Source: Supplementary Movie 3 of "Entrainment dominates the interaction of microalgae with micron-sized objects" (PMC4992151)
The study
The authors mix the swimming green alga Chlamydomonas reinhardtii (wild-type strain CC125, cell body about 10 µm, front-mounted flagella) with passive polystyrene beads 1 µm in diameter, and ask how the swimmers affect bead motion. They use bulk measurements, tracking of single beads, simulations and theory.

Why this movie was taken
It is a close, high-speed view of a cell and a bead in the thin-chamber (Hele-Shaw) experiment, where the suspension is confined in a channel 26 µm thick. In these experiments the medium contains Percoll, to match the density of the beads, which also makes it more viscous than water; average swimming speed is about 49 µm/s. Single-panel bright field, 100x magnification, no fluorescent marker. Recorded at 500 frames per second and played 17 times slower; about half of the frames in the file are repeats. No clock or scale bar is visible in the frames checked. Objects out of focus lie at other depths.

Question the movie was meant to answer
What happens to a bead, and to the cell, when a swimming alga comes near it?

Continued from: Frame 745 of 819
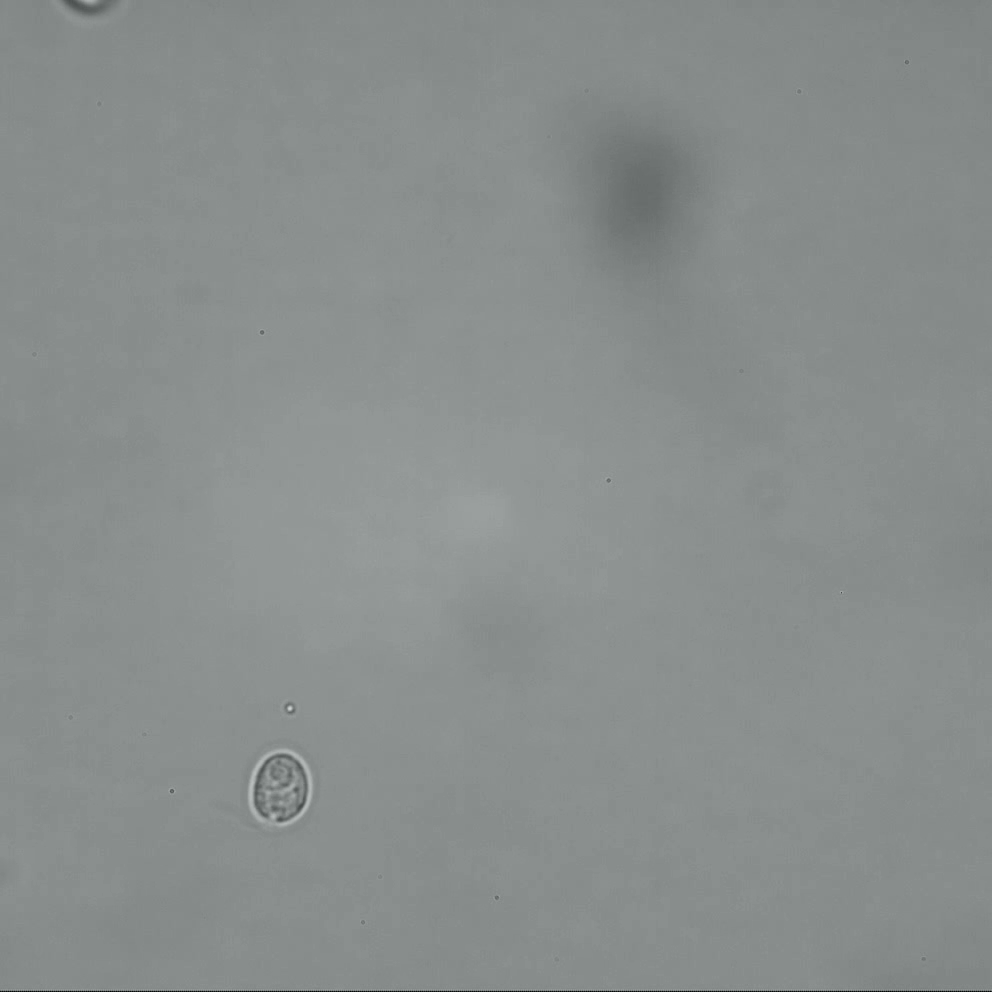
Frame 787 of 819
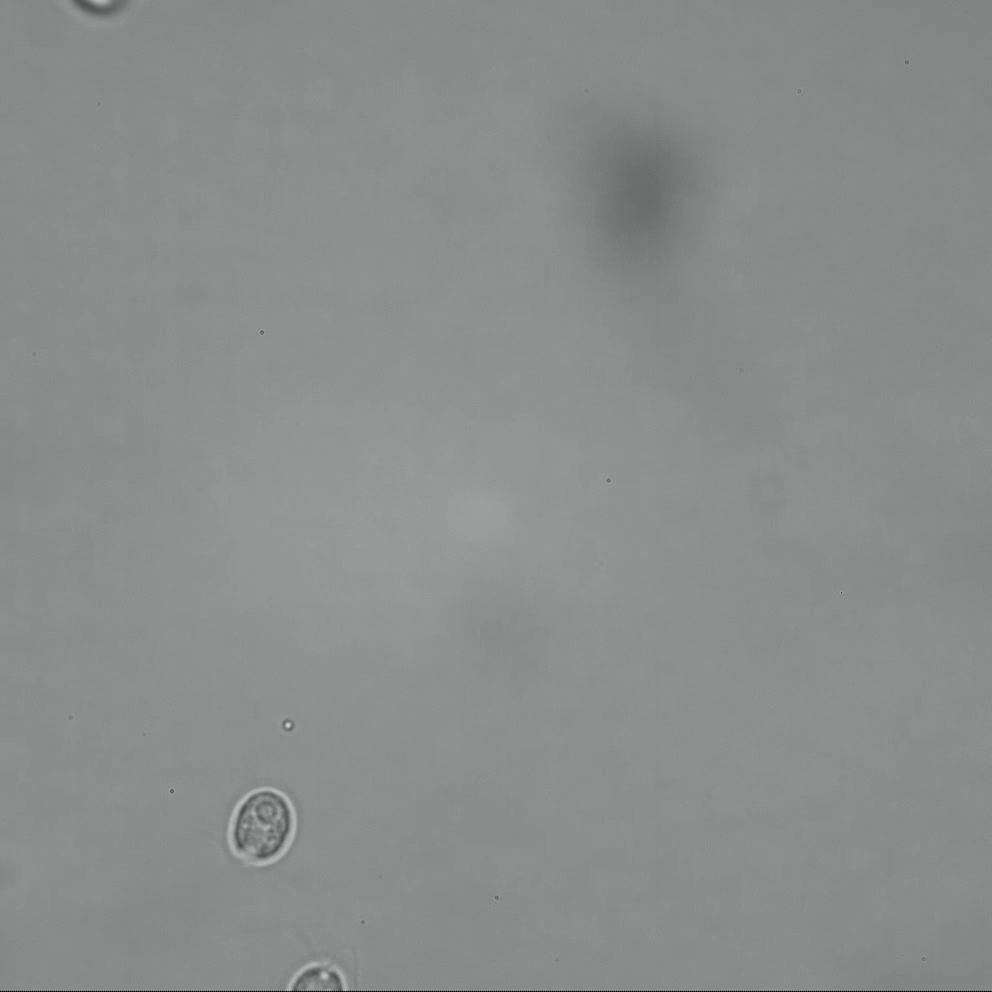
The alga is leaving the bead behind faster: viscous tow persists but now looks weaker. Over about 42 ms the cell advances by roughly 0.6 of its length, while the bead covers only about 40% of that distance, so the gap behind the posterior pole widens to about five bead diameters. Fluid velocity falls with distance from the body, which probably explains the weakening.

The flagella begin the interval out of step, one folded in recovery while the other sweeps, so the body gains little and rocks by several degrees. Full strokes then return, with backslips of about 3 to 6% of body length between the surges. The bead still answers these strokes, at about a third of the body's speed.

The rocking leaves the alga tilted, and it veers sideways. The bead hardly follows, so it now lies off the cell's track.

A second alga enters ahead, flagella leading, swimming roughly toward the first. The tilt began before it came into view, so avoidance is not shown, though its flow could contribute to the later veer.

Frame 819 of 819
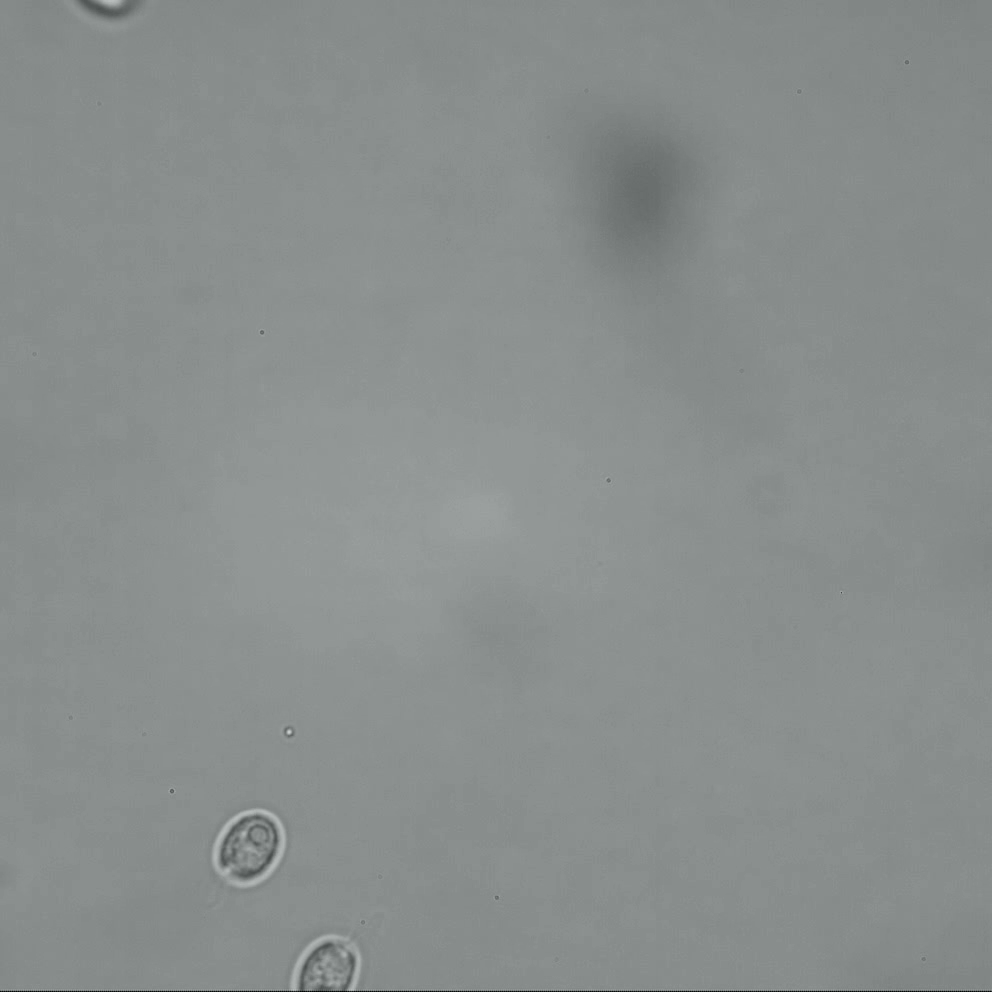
The alga has almost finished its encounter with the bead: its viscous tow is now weak. Over about 32 ms the cell advances by roughly a third of its length, but the bead covers only about a quarter of that distance, widening the gap behind the posterior pole to six or seven bead diameters. That small forward drift still probably exceeds diffusion.

The cell nearly stalls after a flagellum reaches ahead of its anterior pole, then surges, rocks and veers farther from the bead. The second alga swims in the opposite direction and tilts away from the first, so they are passing rather than colliding. Each cell's flow could turn the other, but active avoidance is not shown.

Overall, the alga caught the bead at its front, carried it for several body lengths and shed it along its flank without stopping. Such entrainment, even if rare, would probably disperse beads far more than diffusion.

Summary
Chlamydomonas pulls itself forward with two anterior flagella in a viscous world without inertia, so body and bead move only while forces act. Nearly every stroke shows this: a surge, then a backslip of about 3 to 7% of body length. With no clock, I assume about 1 ms per file frame. The strokes then recur about 73 times per second and the cell swims at roughly twice the reported average. Both are high (about 56 Hz is reported at low viscosity, PMC4361863), so real times may be longer and real speeds lower.

From 0 to 0.1 s the alga approached a nearly still bead. By 0.2 s the bead began responding before visible body contact. From about 0.25 to 0.49 s the cell carried it beside the anterior pole for two to three body lengths, the bead sharing surges and backslips. Just before 0.5 s the bead was thrown forward and outward by about a third of a body length. It then slipped along the flank and passed the posterior pole by 0.65 s. Afterward it drifted forward behind the cell until 0.82 s, probably towed by viscous flow. The alga kept swimming throughout and veered only late, as its flagella fell out of step and a second alga approached.

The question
The movie answers clearly for this one encounter: the bead is entrained. Frame 1 shows it ahead of the cell; frames 313 to 487 show it kept at the anterior edge; frames 493 to 647 show it thrown off, slipping along the flank and being shed; frame 819 shows it six or seven bead diameters behind. Its net displacement is a little over four body lengths, roughly 40 µm, whereas diffusion would give about 1 µm or less. The cell's mean pace is the same before contact and during carriage (about 11 body lengths per second on this clock) and slightly higher afterward, with no shock reversal or avoidance. Only part of the mechanism is answered: slippage excludes lasting adhesion, but not brief contact or flagellar help. One event cannot show how often this happens.

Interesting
1. Carriage ended in a sudden throw, at about five times the cell's mean speed (frames 493 to 499), while the cell crept and rocked as if its flagella had lost synchrony. Body motion cannot account for it, so a flagellar strike or flagellar flow is likely; I am fairly confident of the event, less of the cause. Earlier weak, rocking spells did not release the bead. Three-dimensional tracking of many beads, comparing wild type with uniflagellate or synchrony mutants, could test whether slips end carriage.

2. The shed bead kept stepping with the stroke rhythm across a widening gap, its steps shrinking from about 85% of the body's during carriage to about 55% just behind the cell and a quarter at the end. This probably reflects oscillating viscous flow that weakens with distance. I am fairly confident; flow mapping with smaller tracers, at several chamber depths, would test it.

3. The cell showed no mechanical avoidance although the bead sat near its flagellar bases (frames 313 to 487). Its flagella did fall out of step at times, visibly at frames 547 to 551 and 739 to 757. Similar weak, rocking strokes appeared before the bead was reached (frames 75 to 100), and such slips arise without stimulus in other work (PMC3973360), so the bead need not cause them. Confidence is low. Flagellar calcium imaging, larger beads and mechanosensory-channel mutants would help. The late veer needs paired-cell controls.

